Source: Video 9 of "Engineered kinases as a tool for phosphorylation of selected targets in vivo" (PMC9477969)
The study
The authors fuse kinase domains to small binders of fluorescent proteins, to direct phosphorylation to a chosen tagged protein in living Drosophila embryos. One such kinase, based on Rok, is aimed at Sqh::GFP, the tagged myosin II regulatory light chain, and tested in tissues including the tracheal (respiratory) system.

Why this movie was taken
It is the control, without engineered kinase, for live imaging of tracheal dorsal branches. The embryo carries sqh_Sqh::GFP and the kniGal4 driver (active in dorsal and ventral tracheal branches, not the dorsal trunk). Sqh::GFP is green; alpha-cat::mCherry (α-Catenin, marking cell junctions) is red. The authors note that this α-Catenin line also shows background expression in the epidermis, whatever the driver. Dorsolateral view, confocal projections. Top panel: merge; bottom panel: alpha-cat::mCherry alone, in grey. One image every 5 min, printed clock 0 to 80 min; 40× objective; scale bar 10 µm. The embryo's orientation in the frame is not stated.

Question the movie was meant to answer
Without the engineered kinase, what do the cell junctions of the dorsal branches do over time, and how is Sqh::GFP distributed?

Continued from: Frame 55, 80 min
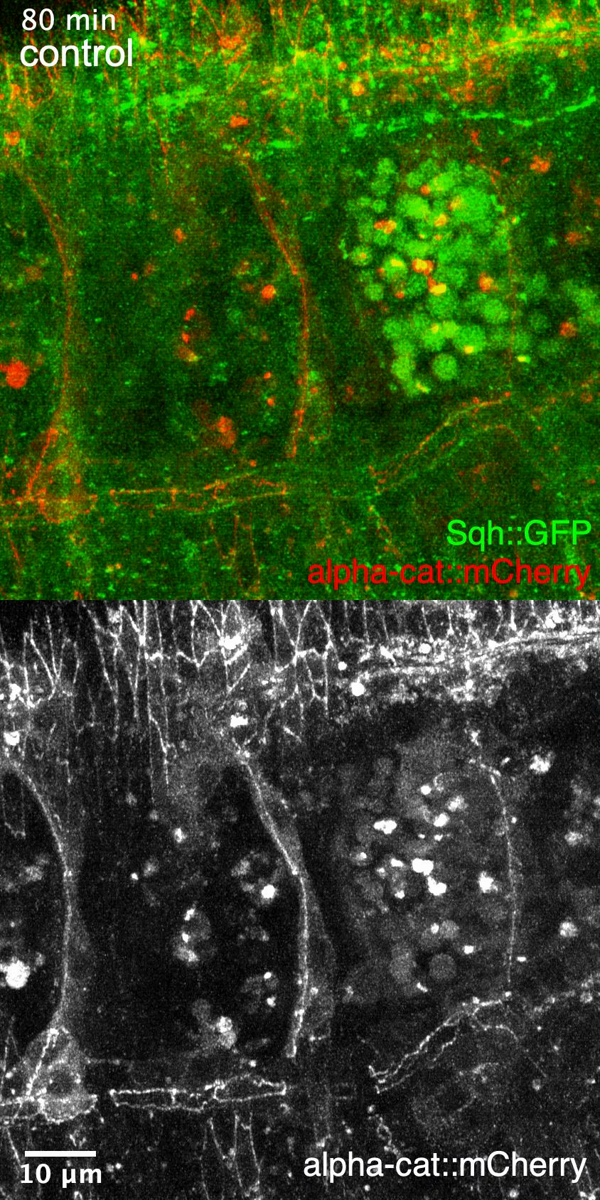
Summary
The dorsal branches are epithelial tubes whose stalk cells, in other work, rearrange from side-by-side to end-to-end, turning intercellular junctions into self-sealed seams (PMC7729023). At 0 min, their α-Catenin lay in spots and short lines. By 20 min the distal middle stalk carried one long thin line, while nearer its base two transverse contacts and a pair of parallel lines formed a box, probably cells still side by side. The stalk above this box lengthened from about 30 to 37 µm by 25 min, then stayed at that length to 55 min. The box began to break up at 50–55 min, and by 60 min one line ran to the foot of the stalk. From 60 to 80 min, three slender branches carried long, nearly continuous lines, with cell bodies flanking the two clearest. Much of their dorsal movement matched that of the surrounding tissue.

Meanwhile, the epidermis completed dorsal closure in view. Sqh::GFP-rich edges, probably actomyosin cables, met at a fork that advanced about 1 µm/min from 25 to 45 min. The remaining lens of amnioserosa then narrowed to a slit by 55–60 min and largely a seam by 70 min. Edge tension, zippering and amnioserosa contraction may all contribute; the movie cannot separate them.

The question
The movie answers partly. Without the engineered kinase, dorsal-branch junctions progress from spots and short segments (0 min) to long, thin lines, first distally (20, 45 min) and then to the base (60 min), and the branches remain intact and slender (80 min). This fits normal intercalation, but the view deepens between 55 and 60 min, and individual self-sealed seams are not resolved. Sqh::GFP shows no detectable enrichment along these junctions in any frame; around the branches it is diffuse or punctate, while it is strong at the closing epidermal edges (20, 45 min) and outlines the dorsal trunk as two thin lines (60–80 min). In the companion movie with the kinase, bright Sqh::GFP foci stud the branches; none do so here. Low myosin levels in the branches cannot be excluded.

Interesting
1. The epidermal seam loses Sqh::GFP after the edges meet, visible along its older part from 35 min. The cable may disassemble on fusion. Moderately sure, since focus varies; test with depth-resolved Sqh::GFP and actin imaging, normalised to a membrane marker.

2. Narrow α-Catenin-lined loops between branch bases (55–80 min) are very probably dorsal trunk, since two continuous Sqh::GFP lines nearly 4 µm apart follow them. As kniGal4 should not act there, the line's driver-independent expression probably extends beyond the epidermis. The trunk also moves about 4 µm dorsally from 60 to 80 min. Fairly sure of the trunk, less of the expression; test by imaging the line without Gal4, with a tracheal lumen marker.

3. A second Sqh::GFP line, parallel to the closed seam and about 10 µm beneath it, is longest at 80 min, after short stretches from 55 min. It may mark cardioblasts assembling myosin during heart formation, or another structure. Low confidence; test by co-labelling cardioblasts and imaging in cross-section.

